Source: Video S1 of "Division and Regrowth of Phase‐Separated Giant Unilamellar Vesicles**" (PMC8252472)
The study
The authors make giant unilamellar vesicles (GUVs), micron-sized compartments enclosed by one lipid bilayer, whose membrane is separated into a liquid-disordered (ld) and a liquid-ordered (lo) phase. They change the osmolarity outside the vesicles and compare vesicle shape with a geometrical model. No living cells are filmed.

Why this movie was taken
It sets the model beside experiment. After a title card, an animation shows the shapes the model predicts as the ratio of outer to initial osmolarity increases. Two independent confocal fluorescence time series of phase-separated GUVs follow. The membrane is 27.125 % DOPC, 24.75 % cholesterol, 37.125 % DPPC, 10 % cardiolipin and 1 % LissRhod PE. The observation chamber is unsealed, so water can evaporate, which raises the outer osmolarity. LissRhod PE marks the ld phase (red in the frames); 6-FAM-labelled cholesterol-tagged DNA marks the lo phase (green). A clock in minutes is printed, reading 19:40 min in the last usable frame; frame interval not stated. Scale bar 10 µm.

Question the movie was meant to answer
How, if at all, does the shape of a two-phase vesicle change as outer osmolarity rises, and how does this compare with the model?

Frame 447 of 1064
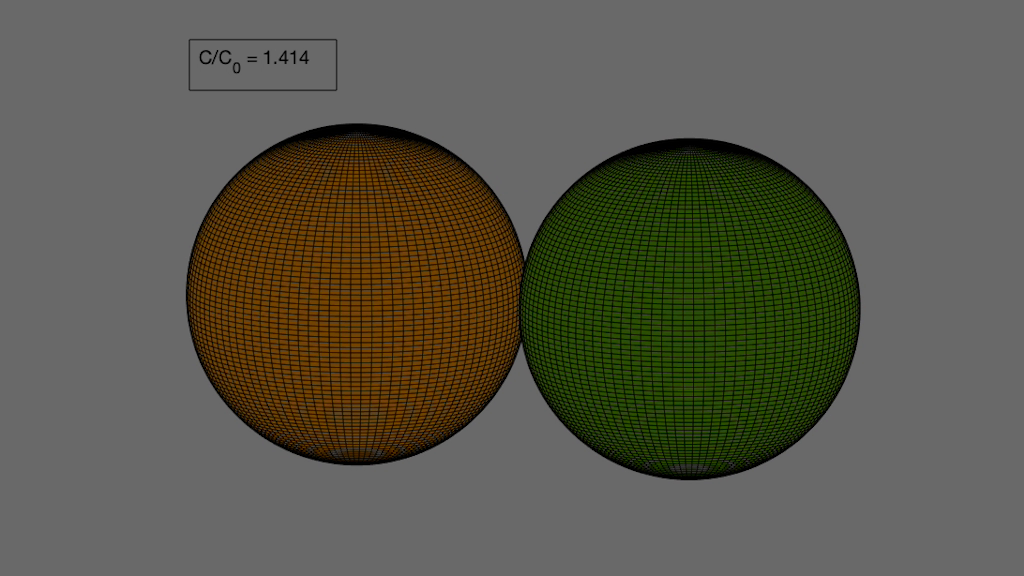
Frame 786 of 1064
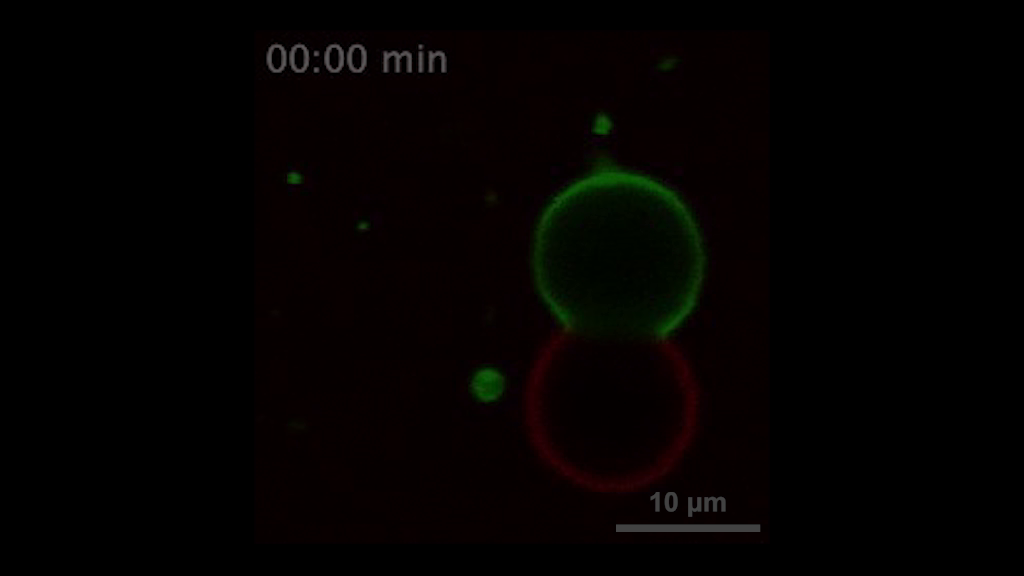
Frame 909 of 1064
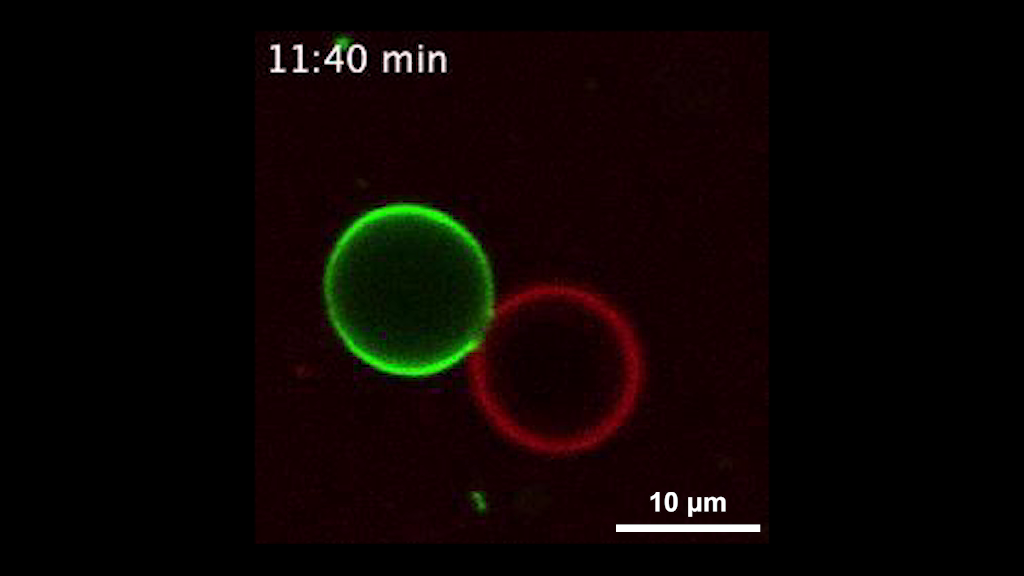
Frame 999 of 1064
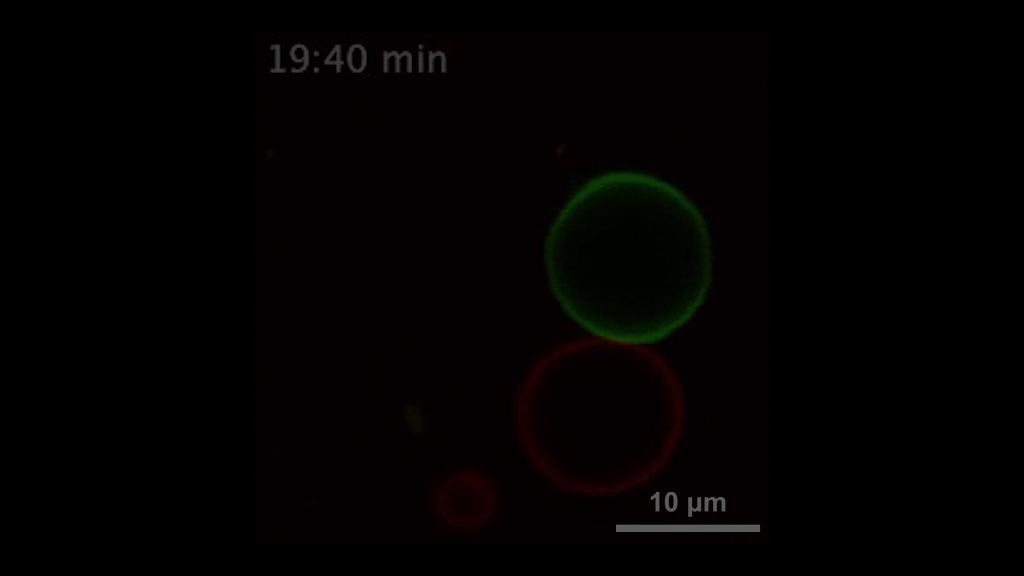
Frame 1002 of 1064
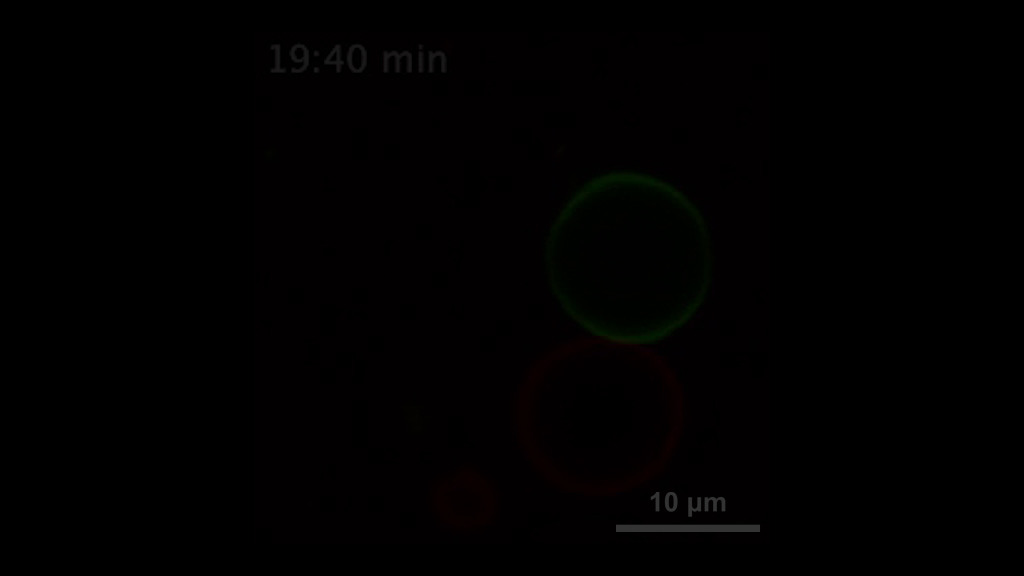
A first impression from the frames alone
Ld lobe fills with internal ld threads only after the neck has closed. Notes: the stretched ld lobe rounds up and long LissRhod PE-bearing threads appear inside it. The geometric model has no store for membrane once both lobes are spheres. Inference: while the neck is open, line tension takes up the slack by constricting; once the boundary is gone, further water loss leaves spare ld membrane, which can go into inward tubes. Neck closure may therefore switch the membrane from one excess-area sink to another. The threads also imply that the ld lobe ended with less volume than a full sphere of its membrane would hold.

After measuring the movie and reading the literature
Spare membrane folds inward after vesicle lobes pinch
In one shrinking two-phase lipid vesicle, after the neck has closed, one half stretches, then rounds up while roughly a tenth to a sixth of its visible surface disappears and long membrane threads appear inside it; the authors already mark this event with an arrow, and shorter threads were present before the neck closed.

The question is where a shrinking two-phase vesicle puts its spare membrane. Long internal threads after neck closure occur in 1 of the 2 vesicles filmed in Video S1 and clearly in none of three other movies. The tests that would show cause (outside dye, controlled deflation rate, many vesicles) cannot be run on these files.

What is seen. In the first vesicle the neck is wide at 30:00 and closed in the plane at 30:40. The ld lobe is then clear inside but stretched, 14.4 by 9.4 um at 31:20. At 32:00 a short ld thread leaves its wall, and by 32:40 long threads fill a nearly round lobe. The first reader's frames are black; the event is at 705-715. Detected thread length goes from 0 to 11 um, then 7 um. Apparent lobe area falls 14-16 % from 705 to 715 by thresholded outlines and 10 % by the rim peak; volume falls 16-19 % or 9 %.

What is inferred. That the missing area sits in inward tubes is the simplest reading, but their openness and width are unmeasured.

What went against the finding. The same vesicle holds ld threads at 0:40-6:20, one attached to the wall at 6:20, when the boundary was at its widest. The first reader listed this as a refutation of "only after". Fig. S2b shows long threads in a vesicle whose boundary is still open. The second vesicle looks closed for several minutes with at most 1.2 um of detected thread and no step in lobe area. So closure is not necessary and not by itself sufficient. The match to the predicted closing volume is soft: 0.72 of the start by circle fits, 0.64 if the start is measured by revolution, against 0.707. Water loss seems to speed up around closure and the lo lobe is drawn to a point at 30:00, so faster deflation or pulling could be the trigger. The clock is unsafe: 33:00 is labelled 0.75 h in Fig. S3a.

What is known. Fig. S3a shows this very vesicle, with an arrow, and says tubes form after division is completed. Figs S2 and S9 describe tubes that replace division. The nearest outside paper opened, PMC6081385, reports inward tubes storing area during evaporation of electroformed charged vesicles; 10 % cardiolipin makes the same cause possible here, untested.

What is left as new is small: a rough area budget, the stretched stage and the early threads, in one vesicle. Following neck width and thread onset in many vesicles at a fixed slow rate, with outside dye, would decide.

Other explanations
1. Fast or strong late deflation is the trigger, not closure (about 45 %; compatible with the material reading). For: total volume falls about 15 % in 28 printed min, then faster around 29-33 min; the authors tie tubulation mainly to high or fast osmotic change or surface contact; the second vesicle, with no step in lobe volume, has no threads. Against: the clock conflicts with Fig. S3a, so speed is unsafe. Untested.
2. A pull on the pair, then release (about 25 % as contributor). For: lo lobe drawn to a point with a tail at 30:00, ld lobe pear-shaped until 32:00. Against: volume falls too, which a pull alone does not give; no puller fully seen. Untested.
3. Older internal tubes reappear or enter focus (about 15 %). For: early threads, and small interior objects throughout. Against: at most 0.9 um detected in 667-697, threads seen leaving the wall at 707, contour area falls together with them.
4. Separate vesicles or tubes above or below the lobe (about 5 %). Against: threads stay within the lobe outline in five frames and touch its wall. No z-stack.
5. Display, focus or splice artefact (threads under 3 %; size of the area fall about 20 %, as the 10 % rim-peak value shows).

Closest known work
PMC8252472 (source, opened): same vesicle, same event, called lipid tubes after division; no area budget, no early threads noted.
PMC6081385 (passages opened), nearest outside paper: electroformed charged DOPC/DOPG vesicles form inward tubes on slow evaporation in more than 90 %, area stored in tubes, tube interiors open to outside dye, charged-lipid asymmetry as cause. Same: electroformed, anionic lipid, evaporation, inward threads, area budget. Differs: one phase, no neck; tubes below resolution when fresh.
PMC10784401 (passages opened): theory of two-domain vesicles; deflation closes the neck and single domains can then form multispheres. Differs: theory, spheres rather than tubes.
PMC11214096 (in search, not opened): deflation nanotubes with internal droplets.
Left as new: an area and volume estimate, the stretched stage and the early threads, in one vesicle.

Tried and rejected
"Only after closure": rejected by early threads. Closure as sufficient: not supported, 0 of 1 in the second vesicle. Hessian ridge detector missed clear threads, discarded; the top-hat detector finds early and late threads but ignores the outer 1.4 um and also picks up short objects (5.9 um at 663). Circle fits fail at 703-709 and scatter at 711-715, and early frames scatter too (1901 at 551 against 1696 at 561). Whole-vesicle volume at 697 is inflated by a neighbour and 699 failed. Second-vesicle outlines of a check were clipped by my mask; redone in a check, where only 965 and 967 are flagged as clipped. A single figure of 15 % for the area fall: replaced by about 10-16 %, as the rim-peak contour gives 10 %.

